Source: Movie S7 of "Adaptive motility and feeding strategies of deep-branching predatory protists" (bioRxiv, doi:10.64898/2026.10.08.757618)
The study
The authors film and track free-living, bacteria-eating protists with two flagella and a ventral feeding groove, grown in batch culture with bacteria, and measure how they move, feed and spread over surfaces. The species here is the freshwater Reclinomonas americana.

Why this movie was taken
It looks at the surroundings of one loricate cell (a cell in a lorica, attached to a surface). Non-motile bacteria suspended around the cell are tracked as a proxy for the fluid flow. The file opens with a title card carrying a drawing of a cell, followed by a single grey-scale panel recorded with a 10× objective at 6.8 frames per second. The red circle marks the excavate; grey points mark where tracks start. Track colour gives instantaneous velocity, smoothed over 1.5 s, from 0 (dark blue) to 15 µm/s (yellow). Scale bar 50 µm. No clock is printed and the playback speed is not stated.

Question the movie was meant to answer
How, if at all, do the bacteria around the attached cell move, in which directions and how fast, and does this depend on their position relative to the cell?

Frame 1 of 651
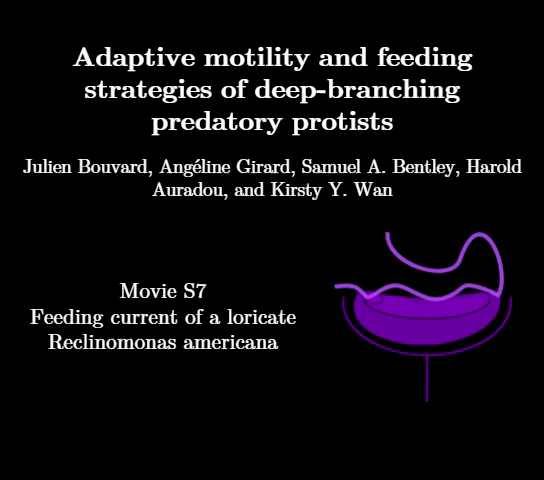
Reclinomonas americana is a jakobid excavate, a bacteria-eater that in its loricate form sits in a secreted cup, the lorica, fixed to a surface by a stalk. No living cell is visible yet, because this frame is a title card, but its drawing lays out the parts. Two flagella arise at the same end of the cell; one arches freely out over the cell, while the other undulates along the ventral groove, which faces the open mouth of the lorica. A small oval at the groove's far end probably marks where prey is taken in.

In other jakobids, the posterior flagellum carries a vane and beats within the groove, drawing water and suspended bacteria through it. The stalk matters mechanically: a swimming cell's thrust moves its body, whereas an anchored cell passes that force to its support and keeps pumping the surrounding water. At this scale viscosity dominates, so the flow should stop almost at once if beating stops, and weaken with distance.

The experiment will test this with non-motile bacteria as passive tracers. Feeding flow should give directed tracks that speed up near the cell, while Brownian motion alone would give short, random ones. The card's "feeding current" is the authors' interpretation, still to be seen in the tracks.

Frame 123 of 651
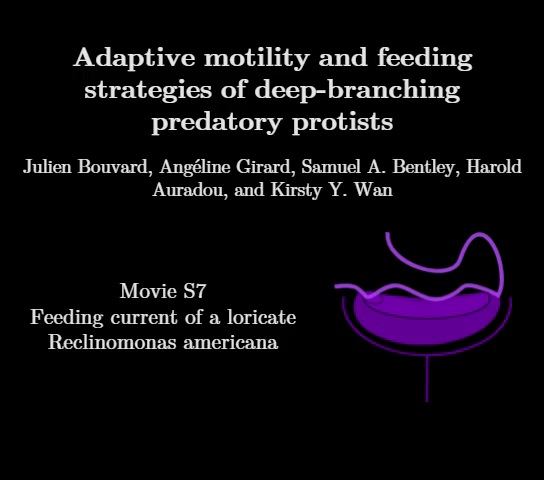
The living *Reclinomonas* cell and the bacteria around it have not yet appeared. The title card is still showing and just starting to fade, and its drawn flagella hold the same pose throughout, so this interval says nothing about beating, flow or feeding. These frames should also not be counted as time in the cell's activity.

The expectations set out earlier therefore stand untested. When the recording starts, the first thing to establish is whether bacteria close to the attached cell travel in a consistent direction while more distant ones only jitter. A shared drift of all bacteria at similar speed, wherever they lie, would instead point to bulk movement of the medium rather than pumping by the cell.

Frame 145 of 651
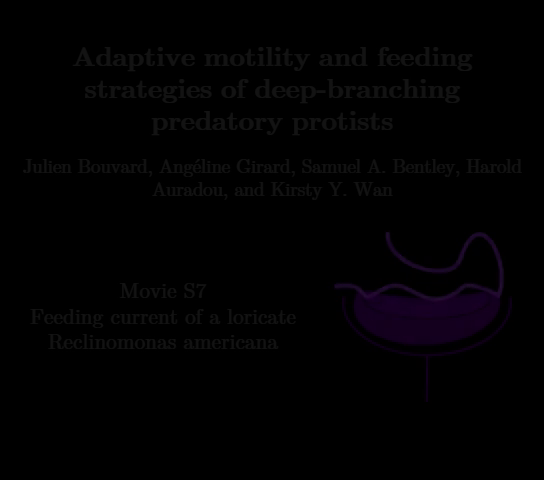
The living *Reclinomonas* cell and its bacteria are still not on view. Over this interval the title card only fades almost to black, and the drawn flagella, groove and lorica keep the same pose as they dim, so nothing here bears on beating, flow or prey capture.

One limit is worth setting before the recording begins. Flagella of protists like this generally beat tens of times per second, well above 6.8 frames per second, and they are too thin to follow easily at 10×. The movie will therefore probably not show the strokes themselves. The bacterial tracks, smoothed over 1.5 s, should instead report the net transport left after many beats, which is the part of the flow that could bring fresh prey toward the groove. Any link from that flow to a particular flagellum will remain an inference.

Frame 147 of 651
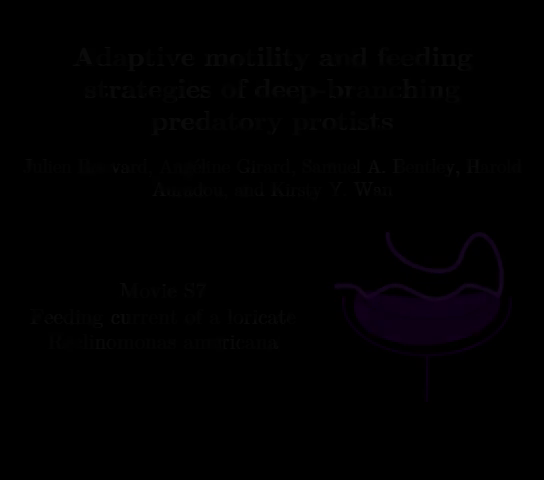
The living *Reclinomonas* cell and its bacteria have still not appeared. Over these two frames the title card only dims further, and the drawn flagella and lorica hold their pose. The faint line of the groove is lost inside the drawn cell body as the card fades, which is no change in a cell. Nothing here tests whether the attached cell moves the water around it, so the choice between a cell-driven current, bulk drift and Brownian jitter stays open until the tracked bacteria come into view.

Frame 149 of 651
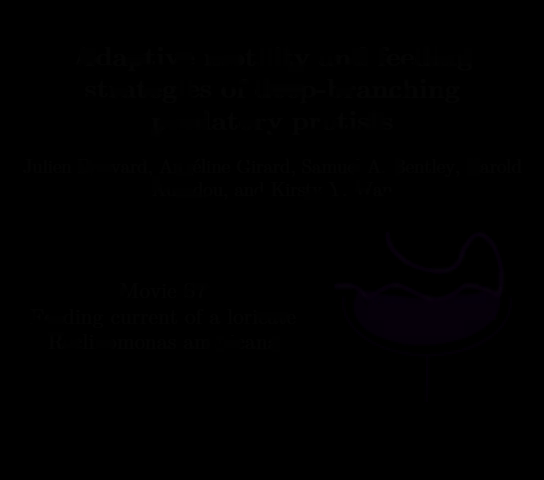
The living *Reclinomonas* cell and its bacteria are still out of view. The title card has only faded closer to black, with the drawn flagella, lorica and stalk unmoved, so these two frames carry no evidence about beating, flow or prey capture, and every expectation set out so far remains untested.

One point will matter when the tracks appear. Non-motile bacteria about a micrometre across diffuse by only a micrometre or so over the 1.5 s smoothing window, so Brownian motion should leave apparent speeds near or below 1 µm/s. Sustained, aligned movement of several micrometres per second close to the cell would therefore need a real flow to carry the bacteria, whether pumped by the cell or drifting with the medium.

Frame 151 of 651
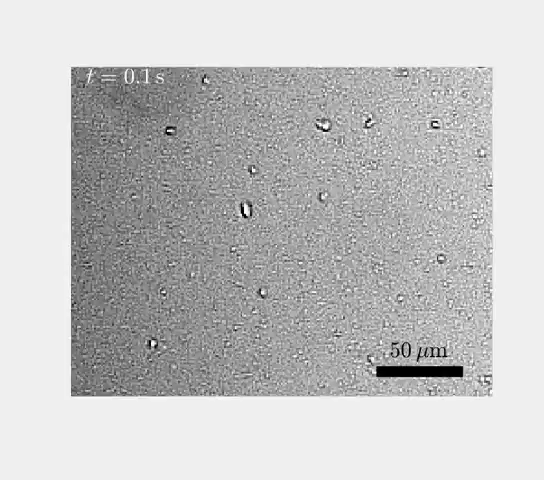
The living preparation is now in view, but a single moment cannot yet show whether the attached *Reclinomonas* moves the water. The recording's own clock reads 0.1 s, about one camera interval, and neither tracks nor the circle identifying the excavate have appeared.

The best candidate for the loricate cell is the elongated, strongly refractile body near the middle of the field. It is roughly 10 µm long, a plausible size for a *Reclinomonas* cell in its cup, though a more compact body some 70 µm away is nearly as large. Groove, stalk and flagella are not resolved in either.

Smaller refractile bodies lie scattered tens of micrometres apart and are probably bacteria, small clumps or other cells, some enlarged by defocus. One moment cannot tell whether each is suspended or stuck to the surface, and only suspended ones can report flow. Their sparse arrangement alone shows neither gathering toward the cell nor drift.

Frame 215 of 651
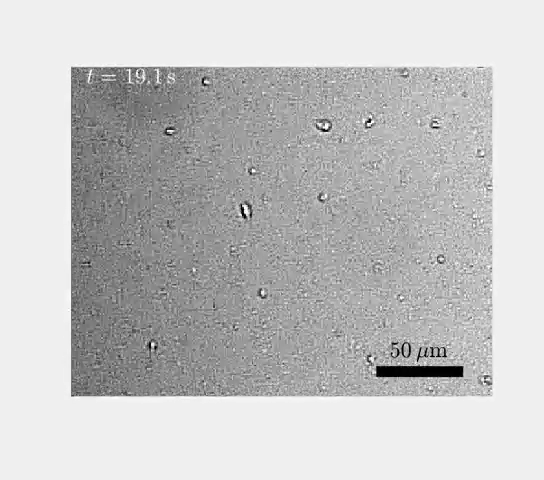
*Reclinomonas* is probably already pumping water past itself. Most distinct bodies, including the attached-cell candidate, shift by less than a micrometre over these 19 s, so they are stuck to the surface and cannot report flow. A free bacterium would diffuse several micrometres in that time.

Among them, however, a few faint specks travel along nearly straight paths that converge on the candidate from one side. The clearest starts about 58 µm away at 6 s, advances at 2-3 µm/s, speeds up to about 5 µm/s by 17 s, and is lost in the grain some 16 µm from the candidate. Others farther out, 60-90 µm away on the same side, creep inward at about 1 µm/s or less. On the opposite side one very faint speck seems to move outward instead, from roughly 10 to 19 µm.

These are probably suspended, non-motile bacteria carried by the water. Their convergence fits neither Brownian motion nor a uniform drift, and it marks the candidate as the likely source of the flow. The flagella are not resolved, so which one drives it cannot be seen.

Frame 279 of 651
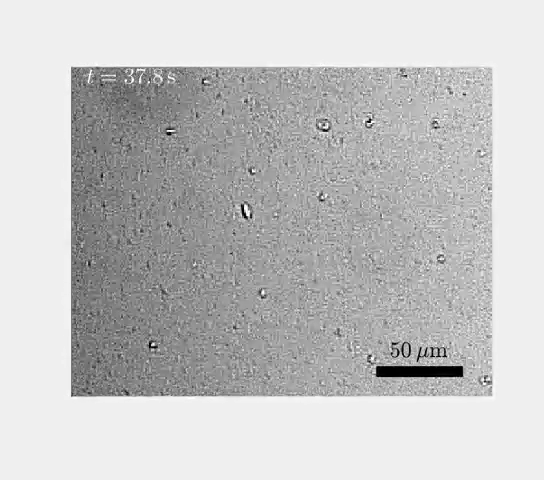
*Reclinomonas* probably keeps pumping, because faint bacteria still stream toward the attached-cell candidate from the same side. Over these 19 s one moves inward from about 50 to 27 µm, another from about 60 to 33 µm, and a faster one crosses from about 43 to 20 µm early in the interval before it is lost near the cell. Farther out, about 80 µm away, movement along the same line is slower, under 1 µm/s. On the opposite side a bacterium recedes from roughly 28 to 50 µm. Inflow on one side and outflow on the other suggest that water is driven past the candidate rather than gathered around it.

The candidate and other distinct bodies keep their places, as stuck bodies should. Many small dark specks also become clearer from about 28 s, widely over the field and without forming a ring or stream around the candidate. Their emergence need not mean that bacteria are arriving: the larger bodies change contrast over the same period, so a slight focus shift is the simpler explanation, although settling could contribute.

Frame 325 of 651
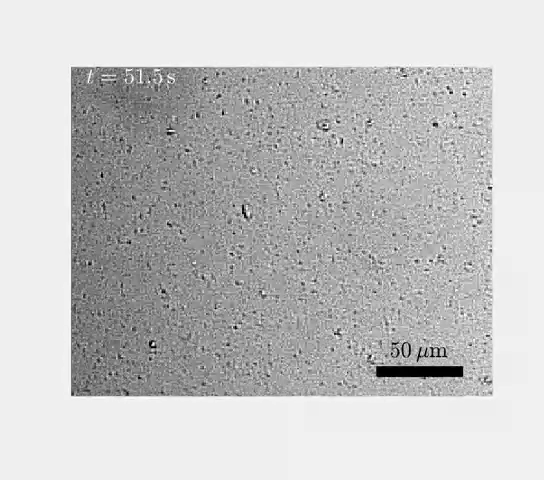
*Reclinomonas* probably goes on pumping through the last 14 s of this showing. After about 40 s a faint bacterium leaves the attached-cell candidate on the outflow side and recedes from roughly 10 to about 45 µm, near 3-4 µm/s. On the inflow side one creeps in from about 63 to 48 µm at 1-1.5 µm/s, and another, about 80 µm away, moves inward more slowly. The contrast between near and far fits a flow driven at the candidate.

The dark specks that sharpen across the whole field between about 42 and 51 s are a separate population. About half of them hold their places to within a micrometre for several seconds, whereas a free bacterium should diffuse roughly 3 µm in 7 s, so many are probably bacteria stuck to the surface. The candidate and other larger bodies stay put while their bright centres shrink or turn dark. Such a simultaneous change fits a continuing focus shift toward a layer of attached bacteria, rather than prey arriving or settling. These stuck bacteria form no stream or cluster at the candidate.

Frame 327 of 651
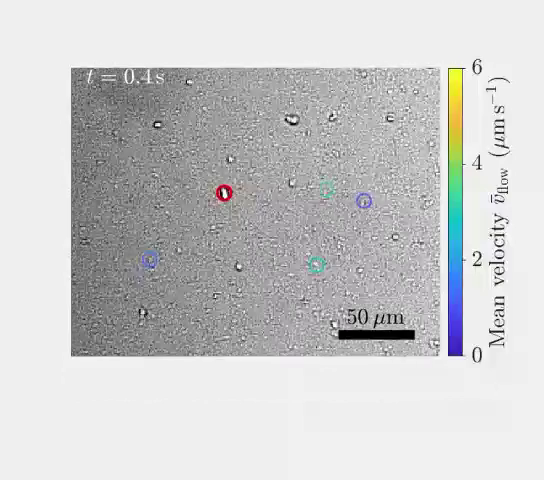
The authors' marker now identifies the *Reclinomonas* cell as the elongated, refractile body I had proposed, which settles that identification. The recording has been replayed from its start, at 0.4 s, so the dark specks have not left the water; this is the earlier focus.

Four faint bacteria are now marked as tracers, separate from the larger, stuck bodies. The printed scale here gives mean velocity, from 0 to 6 µm/s, so each marker probably reports the average over a whole track rather than the speed at this moment. Two carry means of roughly 3 µm/s and lie about 67 and 77 µm from the cell. The other two carry means of roughly 1 µm/s, about 65 and 92 µm away, the nearer one on the cell's opposite side.

These means cannot be read as a map of flow speed at the marked positions, because a bacterium's speed may change along its path. Brownian steps and localisation error could also inflate the slow ones. What the pairing does suggest is that side matters as well as distance: two bacteria equally far away, on different sides of the cell, are carried very differently.

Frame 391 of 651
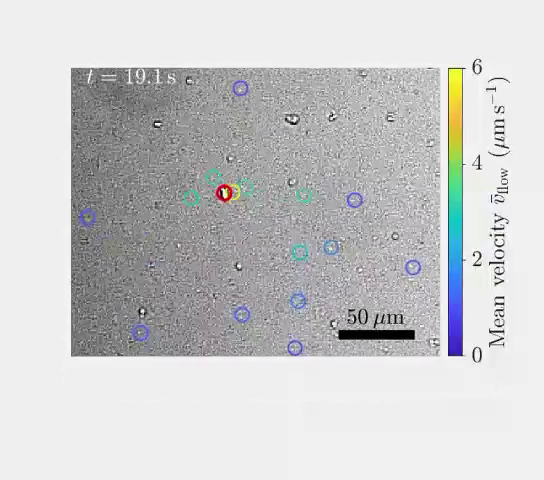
*Reclinomonas* is now clearly seen to drive a feeding current. The clearest evidence is a bacterium that starts about 58 µm away and travels almost straight to the cell, averaging 2-3 µm/s at first, about 4 µm/s next and 8 µm/s over its last 3 s, ending some 6 µm from the cell's centre. Others on that side also approach, while several peripheral bacteria barely move. Acceleration toward a fixed cell cannot come from uniform drift, and the sustained approach is too directed for Brownian motion.

On the opposite side, one bacterium instead recedes from about 16 to 22 µm in 3 s, and another appears beside the cell in the last second and is already about 12 µm out, both suggesting outflow. Probably the groove flagellum drives water past the cell, with the anchored lorica resisting the reaction force and viscosity weakening the flow with distance. Capture is not resolved.

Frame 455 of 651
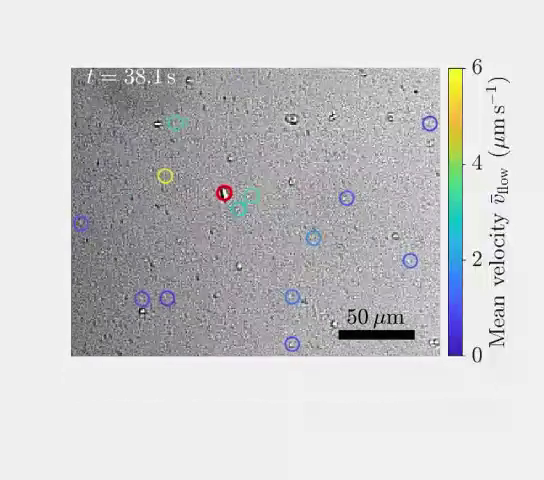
*Reclinomonas* keeps pumping throughout these 19 s, drawing bacteria from one side and sending them away on the other. The bacterium that had just reached the cell does not stay: within 1.3 s it slides round the flank and lies 12 µm out on the far side, where its track ends. A second rounds the same flank about 13 µm from the cell's centre and then recedes. Near 30 s two fast bacteria arrive together and part, one on each flank. One covers about 34 µm in 2.2 s, roughly 15 µm/s, passing within 7 µm of the centre before departing. The other's track ends beside the cell, through capture, defocus or tracking loss.

Two slower bacteria start about 64 and 53 µm away, creep in at 1-2 µm/s or less, then average about 5 and 4 µm/s over their last 3 s, ending 14 and 18 µm from the cell. On the far side, one slows from about 4 to 1.5 µm/s as it recedes from 12 to 56 µm, while another leaves at about 3 µm/s. This firmly supports the outflow. Passing bacteria show that delivery is not capture. Probably the groove flagellum pushes water in one direction, so the anchored cell continually replaces the water it has sampled.

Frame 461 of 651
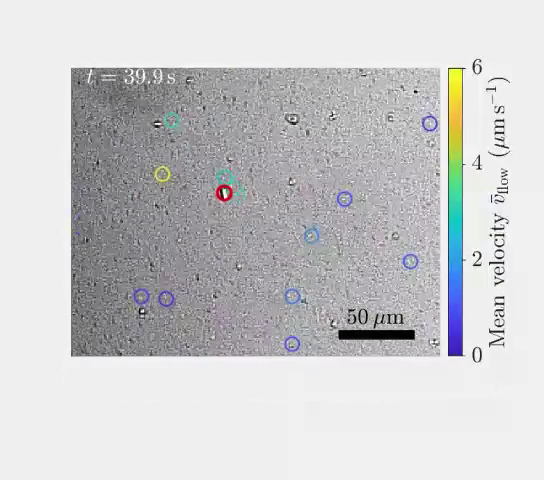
*Reclinomonas* now drives one bacterium past its flank without keeping it, with a second following close behind, which shows inflow and outflow to be two halves of one stream. The two bacteria last seen about 14 and 19 µm from the cell first approach at roughly 7-8 µm/s, then converge beside it, about 9 µm from its centre, by 39.1 s. By 39.9 s the leading one has swung round to the outflow side, about 10 µm from the cell, after covering roughly 20 µm in 1.2 s, or about 16 µm/s. The other is still beside the flank, faintly marked about 9 µm from the centre.

Farther out, the same flow is weak: two bacteria downstream recede at only 1-2 µm/s, some 40-60 µm away, and those upstream creep in at about 1 µm/s or less from 65-80 µm. A force concentrated at the cell, probably from the beating groove flagellum, would give this falloff. Whether the leading bacterium crossed the groove or missed it cannot be told, because neither the groove's position nor the bacterium's height is resolved.

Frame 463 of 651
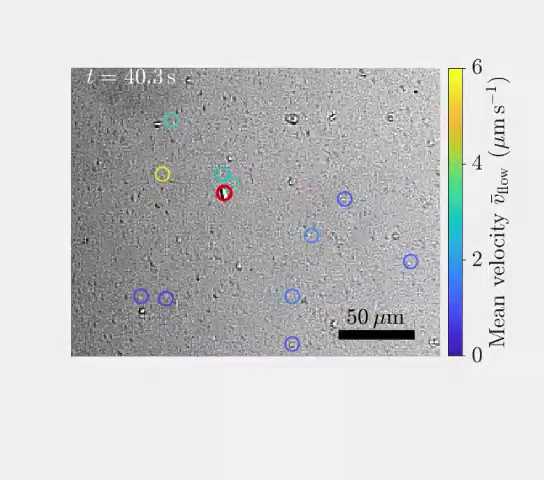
*Reclinomonas* now carries the second of the two bacteria round the same flank, so neither member of the pair is kept. The second has moved from beside the cell to the downstream end of the flank, covering about 8 µm in 0.4 s and still only some 8 µm from the cell's centre. The first, which rounded the flank just ahead of it, moves from about 10 to 13 µm from the centre in the same 0.4 s, roughly 7 µm/s, after about 16 µm/s beside the cell. It is neither held nor drawn back for a second pass over this interval.

Farther downstream, the bacterium whose whole track averages about 6 µm/s hardly moves now, some 43 µm away. On the outflow side fast transport thus seems confined to within about 15 µm of the cell, as expected if the thrust comes from the short flagellum at the groove and the nearby surface adds drag. A change in the bacterium's height could also contribute to its slowing. Most other distant bacteria move too little in 0.4 s to measure.

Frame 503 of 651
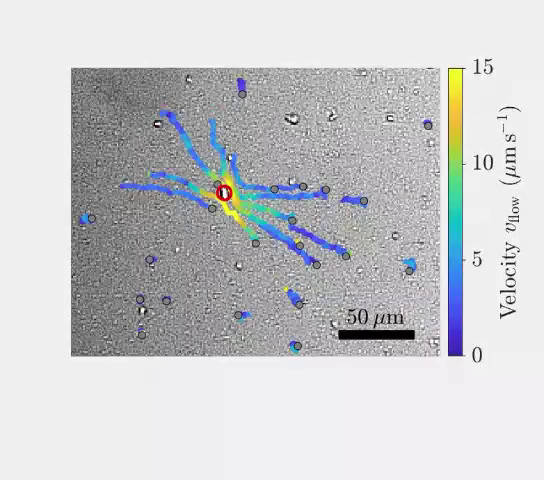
*Reclinomonas* pumps steadily to the end of the recording, and the combined tracks show a one-way stream. Bacteria converge mainly from one side, starting up to 90 µm away, pass on either flank and fan out beyond 60 µm on the other. Two distant tracks off this axis, about 65 µm away, barely lengthen, so speed depends on direction as well as distance. That pattern fits a net push on the water by an anchored cell, probably from the groove flagellum.

Of the pair that rounded the flank, the first one's track ends about 13 µm out, while the second recedes from about 12 to 47 µm in 10 s, at about 3-4 µm/s. One bacterium upstream creeps in from 64 to about 50 µm.

Fast transport reaches farther upstream than downstream: one incoming track runs at about 8-9 µm/s some 30-38 µm away and reaches 12 by about 21-24 µm, whereas outgoing bacteria have slowed to about 4 µm/s by 16-20 µm. Smoothing over 1.5 s spreads the fast zone, and height above the surface could explain slower neighbours. Capture remains unresolved.

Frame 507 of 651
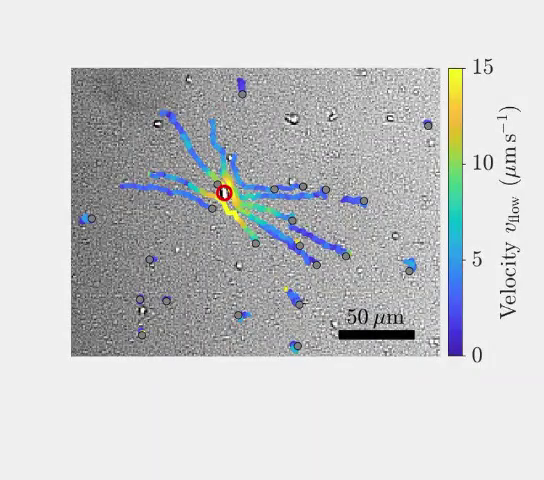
*Reclinomonas* shows no new activity here. Every track keeps its length, starting point and speed, so this appears to be the finished map held on screen, with no further biological time passing. It cannot show whether pumping continued, paused or varied.

The held map does sharpen one point: local speed is not the same as delivery. Two bacteria, about 95 and 130 µm from the cell, show speeds near 5 µm/s yet end within a few micrometres of where they began. Small patches near the top of the scale also sit at the ends of slow tracks, 55-75 µm away. Brownian motion, localisation error or weak smoothing at track ends probably explains these better than local bursts of current.

The feeding current is therefore best judged by long, aligned paths whose speed rises toward the cell and falls beyond it. Capture remains unresolved.

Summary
*Reclinomonas americana* feeds from a fixed spot by moving water past itself. Its stalked lorica probably resists the reaction force, so flagellar thrust pumps water instead of propelling the cell.

The first showing of the recording (0.1-51.5 s) is dominated by the cell and bacteria stuck to the surface, with a probable focus shift, but a few faint bacteria already stream toward the cell on one side and away on the other. The replay, with tracers marked, makes this clear. By about 19 s a bacterium starting 58 µm away had gone almost straight to the cell, averaging 2-3, then 4, then 8 µm/s, and within 1.3 s more it had rounded the flank to the far side. Near 30 s two fast bacteria arrived together and parted, one passing at about 15 µm/s and the other's track ending beside the cell. Between 38.7 and 41 s two more rounded the same flank in succession, the first at about 16 µm/s; the second then receded to 47 µm over the next 10 s. Pumping continued to the end without a visible pause or reversal. The last frames hold the completed track map, so they add no biological time.

The flagella were never resolved, and no capture was confirmed.

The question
The movie answers this clearly for the flow's direction and general dependence on position, and partly for exact speeds. Bacteria move in a one-way stream, converging on *Reclinomonas* from one side and fanning out on the other (frames 391, 455 and 461-463; combined in 503 and 507; faintly, without markers, in 151-325). They typically creep at 1-2 µm/s or less beyond about 50 µm upstream, run faster within about 25-40 µm, and reach 12-15 µm/s beside the cell, then slow to about 4 µm/s within 20 µm downstream. Direction matters too, since bacteria well off the stream's axis, about 65 µm away, move at under 0.5 µm/s. Unknown bacterial height, few tracks and 1.5 s smoothing limit a precise speed-distance law. Frames 1-149 are a title card and do not answer the question.

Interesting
1. The stream is almost radial, and off-axis bacteria hardly move. A force parallel to a nearby surface should produce this pattern, and flows of other attached flagellates are well described by a point force above a no-slip surface (PMC12423646), so the surface may shape the cell's catchment. Moderately sure of the pattern, less of the cause. Test by tracking tracers in three dimensions around loricae at different heights and fitting flow models with and without a wall.

2. Of six tracked bacteria that came within about 13 µm of the cell from upstream, five passed to the outflow side, and only one track ended on the flank. In typical excavates prey is harvested from flow through the groove (PMC12423646), so *Reclinomonas* may sample only a small part of the water it moves. Sure about the passages, unsure about the one track ending and whether any bacterium touched the groove. Test with high-magnification imaging of fluorescent bacteria, counting arrivals, groove contacts and ingestions.

3. Pumping showed no obvious interruption for about 50 s, despite bacteria passing close by. The beat may run continuously without pausing to handle prey, but sparse tracers and smoothing could hide short stops. Low confidence, from one cell. Test with high-speed imaging of both flagella alongside dense tracers, with and without prey.

